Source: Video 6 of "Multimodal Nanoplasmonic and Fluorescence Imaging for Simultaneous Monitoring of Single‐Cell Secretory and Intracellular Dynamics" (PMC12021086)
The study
The authors build a microscope that combines a label-free gold nanohole sensor, which detects secreted molecules around a cell, with four-channel fluorescence imaging inside it. Single cells sit in open-top polymer microwells (150 µm diameter).

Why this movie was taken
It is one channel of a multichannel recording of a single B2A2 cell, a rat IgM-secreting hybridoma line, on an anti-IgM-coated sensor. The cell was also stained for nucleus, Golgi and ATP, shown in other movies. This channel shows SYTOX deep red (125 nM in the medium), which enters and binds DNA only if the membrane is compromised. The thin white line is the cell boundary, segmented from bright-field images; pixels outside it are set to zero for display. The dashed circle is not labelled; it is probably the microwell or analysis-area edge. 40X water-dipping objective, 37 °C, a frame every 15 min, printed clock 0 to 360 min. No scale bar.

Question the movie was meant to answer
Does SYTOX signal appear inside the cell boundary during the recording, and if so when and where?

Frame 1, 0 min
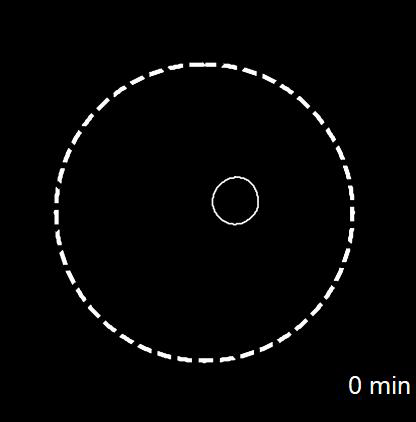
The cell is a single B2A2 hybridoma, a fusion of an antibody-making B-lineage cell with a myeloma partner, which divides indefinitely and secretes rat IgM. In such cells, IgM chains are folded and assembled in the ER, pass through the Golgi and leave by exocytosis, a route that depends on ATP and an intact plasma membrane. Here the anti-IgM-coated sensor captures what is released, so the experiment must distinguish regulated export from leakage out of a dying cell. SYTOX deep red makes that check: the dye is excluded by a sealed membrane, but once the membrane is breached it reaches DNA, mostly in the nucleus, and fluoresces strongly on binding.

At 0 min the cell is keeping the dye out: no SYTOX signal is visible anywhere inside its boundary, so its membrane is probably intact and the cell alive at the start. Darkness outside the boundary carries no information, because those pixels were set to zero. The nearly circular outline fits a weakly adherent, unspread cell, as is usual for hybridomas. Exclusion does not prove full health, since early apoptotic cells also keep SYTOX out, and this channel alone cannot show whether the cell is secreting.

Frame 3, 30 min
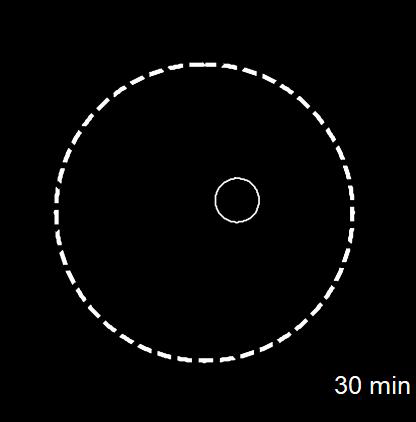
The cell is still keeping SYTOX out: its interior stays dark through 30 min, so the membrane has probably remained sealed against the dye. In tumour cells with a membrane pore, SYTOX Green begins to light the nucleus after about a minute and keeps building for many minutes, more slowly at lower dye concentration [PMC5574961]. At only 125 nM here, a large lasting rupture at the start would probably show by now, but a small one could still be developing. A wound that resealed quickly, as cells can do by calcium-triggered exocytosis, might admit too little dye to detect.

The cell's outline becomes slightly rounder and loses roughly a tenth of its projected area, with little displacement. The cell may be settling, with cortical actomyosin tension rounding it up, or losing a little water. Modest shrinkage can also accompany early apoptosis, but a change this small could come from focus or bright-field segmentation, so it is not evidence of death. Any IgM released so far is unlikely to reflect gross lysis.

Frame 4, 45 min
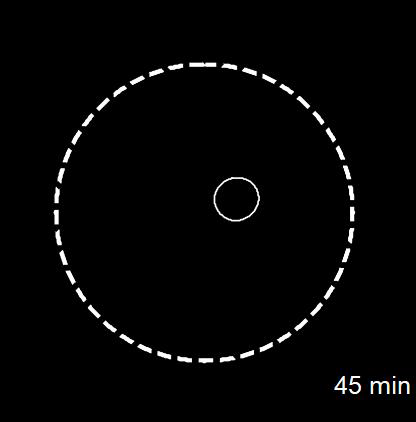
The cell is still excluding SYTOX at 45 min: no signal appears inside its boundary, so its membrane has probably stayed sealed against the dye and the case for a lasting breach before this point weakens further.

The shrinkage noted by 30 min has slowed sharply. The cell loses only about 2% more of its projected area and stays nearly round, with only a tiny shift in position and outline that is within what segmentation or focus could produce. In other cells, apoptotic volume loss usually progresses and is often followed by blebbing. A loss that is levelling off without visible blebs fits settling, or measurement variation, rather better than early apoptosis, although 15 min is a short test and a smooth segmented outline could miss small blebs. The cell is probably regulating its volume through ATP-driven ion pumping, but this channel cannot show that directly.

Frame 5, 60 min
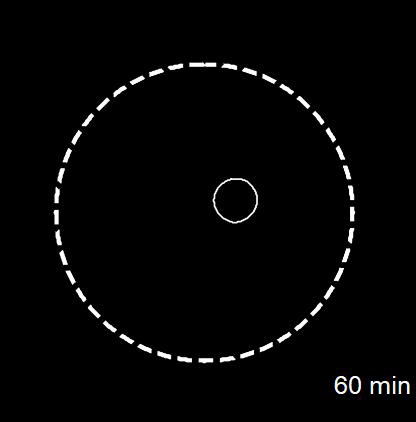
The cell changes little: after an hour in SYTOX it still shows no signal inside its boundary, so its membrane is probably still sealed against the dye. Continued exclusion means that any IgM reaching the sensor in this first hour more likely left by exocytosis than through a ruptured membrane, though this channel cannot show whether any was released.

The cell's projected area edges down by another 1 to 2% and is now about 13% below its starting value, while the cell stays about as round. Each recent step is within segmentation variation, but all have run in the same direction since the start, so slow water loss or settling cannot be dismissed. Early apoptotic shrinkage also remains possible, although the loss is slowing and the cell shows no distinct bulge. Its small displacement and the slight points on its outline are no larger than earlier segmentation differences, so they are not evidence of blebbing or crawling. The cell is probably resting loosely on the antibody-coated surface, with cortical tension keeping it round and little spreading or traction.

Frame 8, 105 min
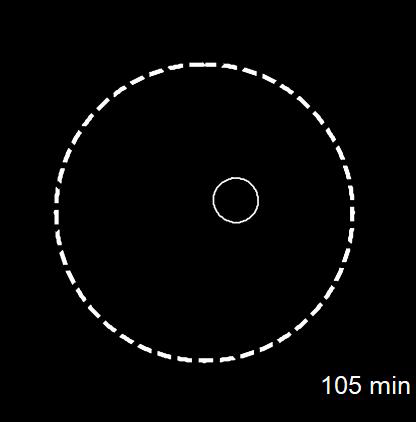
The cell continues to exclude SYTOX through 105 min: no signal appears inside its boundary at 75, 90 or 105 min, so its membrane has probably stayed sealed against the dye. A lasting rupture in the earlier part of this interval would probably have left DNA-bound dye by now, so gross lysis remains an unlikely source of any IgM on the sensor.

The cell's slow shrinkage ends here. Its projected area reaches its lowest value at 75 min, about 14% below the start, then rises at 90 and again at 105 min by about 8% in all, recovering half of the loss while the cell stays round and in place. A reversal like this fits volume regulation, or slight flattening onto the surface, better than apoptotic shrinkage, which normally continues. A slow change in focus or in the segmented boundary could produce the same curve. Cells dying by necrosis typically swell before they rupture, but this gain only returns the cell toward its original size. The lack of spreading or crawling again suggests weak traction on the antibody-coated surface.

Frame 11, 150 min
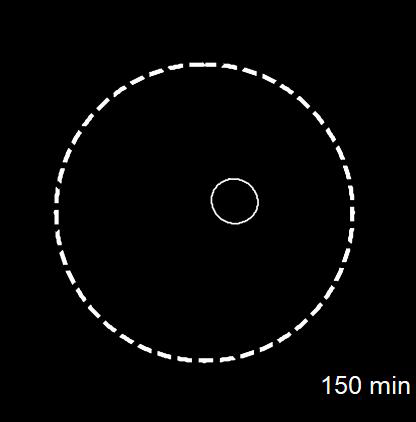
The cell is still excluding SYTOX at 150 min: no signal appears inside its boundary at any time point since 105 min, so its membrane has probably stayed sealed against the dye. Release of IgM through gross lysis therefore remains unlikely.

The cell becomes very slightly oval, widening by about 4% along one axis while the other hardly changes. Each step is within segmentation error, but the widening runs in the same direction through the interval and follows the small area gain noted at 105 min. Together these would roughly cancel the early area loss, which further weakens the case for progressive apoptotic shrinkage. If real, the change probably reflects slight cortical relaxation, flattening onto the antibody-coated surface or growth. A slow rise in water content before necrosis would also enlarge the cell, but swelling should widen it more evenly, and a projected outline cannot separate volume from shape.

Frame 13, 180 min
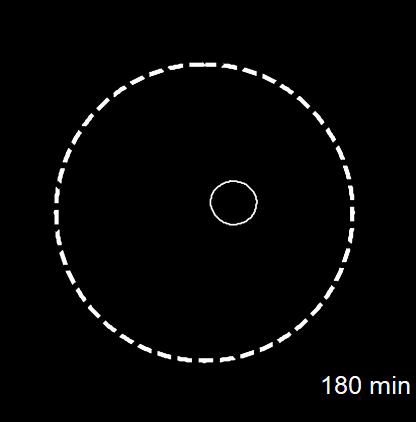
The cell is still keeping SYTOX out at 180 min, halfway through the recording: no signal appears inside its boundary at 165 or 180 min, so its membrane has probably remained sealed against the dye for three hours. That keeps exocytosis the more likely route for any IgM reaching the sensor, although this channel cannot show that the cell is secreting.

The cell does not widen further. Both of its axes shorten by about 2%, so it is about as oval as at 150 min and its projected area slips by nearly 4%. This is within segmentation error, but the area gain up to 150 min has not continued, which weakens the idea of slow swelling before necrosis. The cell's volume is probably fluctuating around a steady value, with the slight ovalness reflecting a minor difference in cortical tension or tilt. Its shift of about 4% of its diameter is too small to indicate crawling.

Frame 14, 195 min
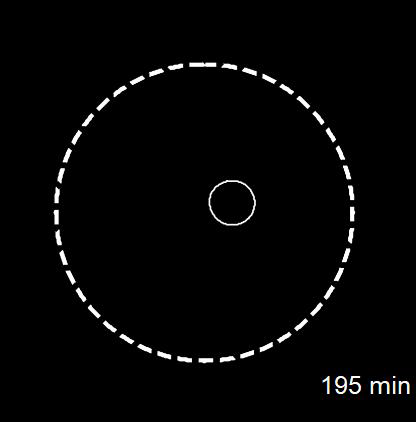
The cell did not visibly change in a way that suggests injury: it is still keeping SYTOX out at 195 min, with no signal inside its boundary above the faint compression noise that surrounds the drawn outline. Its membrane is therefore probably still sealed against the dye, and exocytosis remains the likelier route for any IgM reaching the sensor.

The cell becomes marginally rounder again, its two axes now differing by about 4% rather than 6%, while its projected area stays the same. The slight ovalness noted at 150 and 180 min is thus not progressing, so it was probably segmentation variation or a passing change in cortical tension or tilt, rather than the start of spreading or of elongation before division. The cell's shift of about 3% of its diameter is too small to tell crawling from passive drift of a loosely held cell.

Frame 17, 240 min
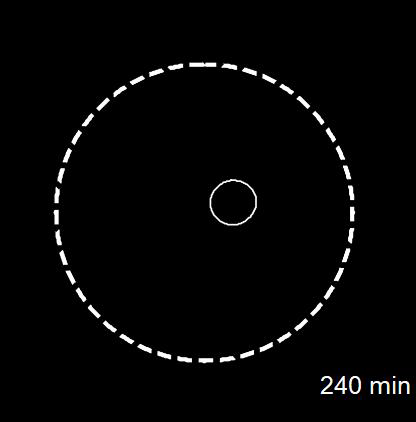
The cell did not visibly change: it is still excluding SYTOX at 240 min, with no signal inside its boundary at 210, 225 or 240 min, so its membrane has probably stayed sealed against the dye for four hours.

The length of this exclusion now bears on the caveat raised at 0 min. In culture, where no phagocytes clear them, apoptotic cells often become leaky within several hours (secondary necrosis). A cell already committed to apoptosis at the start might therefore have begun to admit dye by now. This one has not, and its area and roundness stay within about 3% of their values at 195 min, with no progressive shrinkage. Early apoptosis at the start is thus less likely, though not excluded, since the timing varies widely.

The cell has not divided either, which is unsurprising because hybridomas typically take most of a day to double.

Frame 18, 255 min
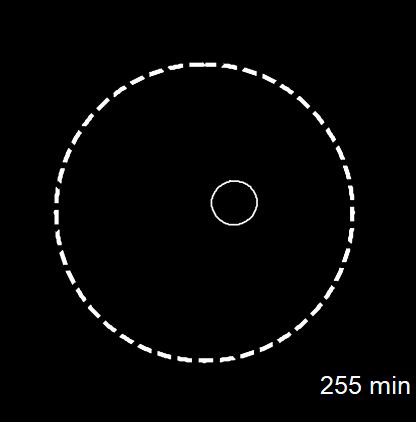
The cell did not visibly change: it is still excluding SYTOX at 255 min, with no signal inside its boundary beyond the faint compression noise beside the drawn line. Its membrane is therefore probably still sealed against the dye, although a breach in the last few minutes might not yet show. The cell keeps its nearly round outline, and its differences of about 2% in area and position are within segmentation variation, so they show neither shrinkage, swelling nor crawling.

One limit applies to this and all the earlier notes. No dead cell has appeared in this channel to show how brightly DNA-bound SYTOX would display here, so the darkness rules out strong nuclear staining more firmly than a weak, slow leak. Gross lysis remains an unlikely source of any IgM on the sensor, while a small leak cannot be excluded from this channel alone.

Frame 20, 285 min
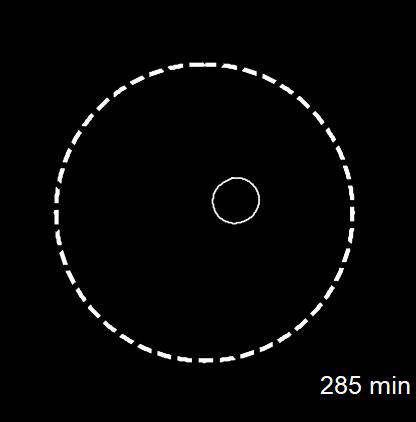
The cell is still excluding SYTOX at 285 min: no signal appears inside its boundary at 270 or 285 min, so its membrane has probably stayed sealed against strong dye entry. Exocytosis therefore remains a likelier route than gross lysis for any IgM reaching the sensor.

The cell's projected area is about 5% larger than at 255 min, with a gain of roughly 4% along its long axis and 2% along its short one, so it enlarges without becoming rounder. This matches the size of earlier fluctuations that did not persist, so it is not clear swelling or growth. If real, slight water uptake or flattening onto the antibody-coated surface could explain it. Its centre also shifts by about 6% of its diameter, mostly in the last 15 min, which fits passive drift or a small cortical movement without showing active crawling. The slightly more uneven outline carries no distinct bulge, so it is not evidence of blebbing.

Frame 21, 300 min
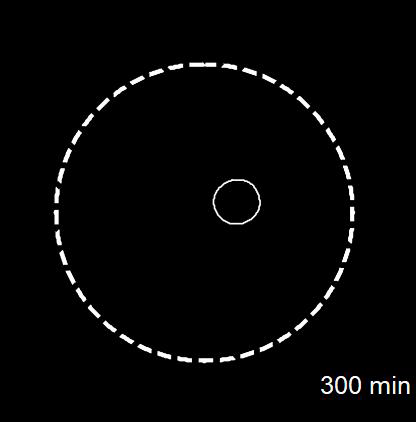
The cell did not visibly change in a way that suggests injury: it is still excluding SYTOX at 300 min, with no signal inside its boundary, so its membrane has probably stayed sealed against strong dye entry for five hours. Gross lysis remains an unlikely source of any IgM on the sensor.

The cell gives back about half of the area gain noted at 285 min, mostly by losing roughly 2% along its longer axis. This partial reversal weakens the idea of water uptake or flattening and fits segmentation variation or small fluctuations around a steady volume. A cell swelling toward necrosis would be expected to keep enlarging. The slight unevenness of the earlier outline has not grown into a bulge, so there is still no sign of blebbing. The cell's shift of about 3% of its diameter is too small to separate crawling from passive drift.

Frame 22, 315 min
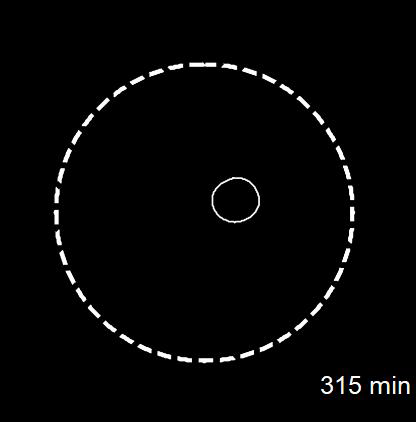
The cell did not visibly change in a way that suggests injury: it is still excluding SYTOX at 315 min, with no signal inside its boundary beyond the faint compression noise beside the drawn line. Its membrane has therefore probably stayed sealed against strong dye entry, and gross lysis remains an unlikely source of any IgM on the sensor.

The cell holds its projected area to within about 2% of the 300 min value, so the small gain seen at 285 min has neither resumed nor fully reversed, which fits a steady volume better than swelling toward necrosis. One side of the cell is slightly flatter, with no bulge to suggest blebbing. If real, this probably reflects a local difference in cortical tension, but segmentation could equally produce it. The cell's shift of about 4% of its diameter again fits passive drift of a loosely held cell as well as weak crawling.

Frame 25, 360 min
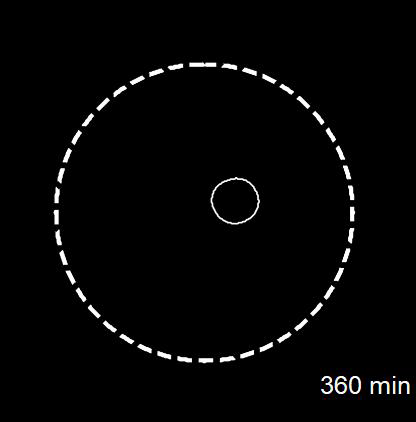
The cell ends the six-hour recording still excluding SYTOX: no signal appears inside its boundary at 330, 345 or 360 min, as at every earlier time point. The answer from this channel is therefore that no dye entry was detected, and the membrane probably stayed sealed against strong entry throughout. A rupture just before 360 min, or a weak leak below the display's sensitivity, would be missed.

The cell becomes slightly more oval at 330 min, its axes differing by about 8%, then rounds up at 345 min and stays nearly round at 360 min, while its area stays within about 3%. This back-and-forth fits segmentation variation or small changes in cortical tension, and shows neither progressive apoptotic shrinkage nor swelling toward necrosis. The tiny points on the final outline are too small to count as blebs.

Any IgM captured over these six hours more likely left by exocytosis than by gross lysis, but proof of secretion must come from the sensor channel.

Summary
A B2A2 hybridoma cell makes IgM in its ER, passes it through the Golgi and exports it by ATP-dependent exocytosis. An intact plasma membrane keeps that export distinct from leakage and excludes SYTOX deep red. A lasting breach would let the dye reach nuclear DNA and fluoresce.

The cell showed no SYTOX signal from 0 to 360 min, so its membrane probably stayed sealed against strong dye entry. Its projected area fell steadily to about 14% below the start at 75 min, recovered to within about 3% by 150 min, and then fluctuated, ending about 2% below its starting value. It remained nearly round, with slight ovalness that came and went, and neither spread, visibly blebbed nor divided. This pattern argues against progressive apoptotic shrinkage or swelling toward necrosis. Any IgM captured by the sensor therefore more likely came from exocytosis than gross lysis, but this channel does not show secretion.

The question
No SYTOX signal appeared inside the cell boundary, so there is no time or place of entry to report. The movie answers this clearly for strong staining: the cell's centre is fully dark in all 25 frames, and only faint compression noise lies beside the drawn line.

It answers the wider question of membrane integrity only partly. No dead cell appears in this movie. In another of the study's recordings, probably the same dye in a different cell, a signal concentrated in the middle of the cell emerges after about two hours and strengthens for 20 hours. If that is SYTOX, slow entry can be displayed in this system and the dark cell here is a meaningful negative, although the two display scales may differ. A weak leak could still be missed, as could a brief resealed wound or a rupture just before 360 min; at 125 nM the dye would also build up slowly [uptake slows at lower concentration: PMC5574961]. Early apoptotic cells also exclude SYTOX. Masking hides any signal outside the outline.

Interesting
1. The cell shrank for 75 min, then recovered. It may have adjusted its volume after transfer to the well, or settled and later flattened. The smooth fall and rise over successive frames makes random segmentation error less likely, but slow focus drift could do the same, so confidence is low to moderate. Three-dimensional volume imaging, with medium osmolality controlled, would test this.

2. The cell's centre moved about 9% of its diameter by 225 min, yet was back near its starting point by 285 and 360 min. It may be tethered by surface IgM binding the anti-IgM coating; IgG-secreting hybridomas do carry some surface antibody [PMC4552657], but B2A2 is untested here. In what appears to be the nuclear recording of the same cell, the single nucleus moves to a different side of the cell, mostly after 180 min, so the cell may be rolling, which would argue against firm tethering, or the nucleus may be repositioning inside it. Confidence in the return is moderate, but low for its cause, since stage drift is possible and the dashed circle is a fixed drawing. Track well landmarks and compare coatings without anti-IgM, then apply gentle flow.

3. If the dashed circle is the 150 µm well, the cell is about 23 µm across, which seems large for a hybridoma. Two other cells in the study's recordings measure about 22 and 27 µm on the same assumption, the larger one later appearing as a pair, apparently after dividing. The size is therefore probably shared by these cells, or inflated by the outline or scale, rather than a mark of polyploidy or unusual secretion in this one. Confidence is low, because the circle is unlabelled. Calibrate the scale, then measure DNA content and compare size with secretion across cells.

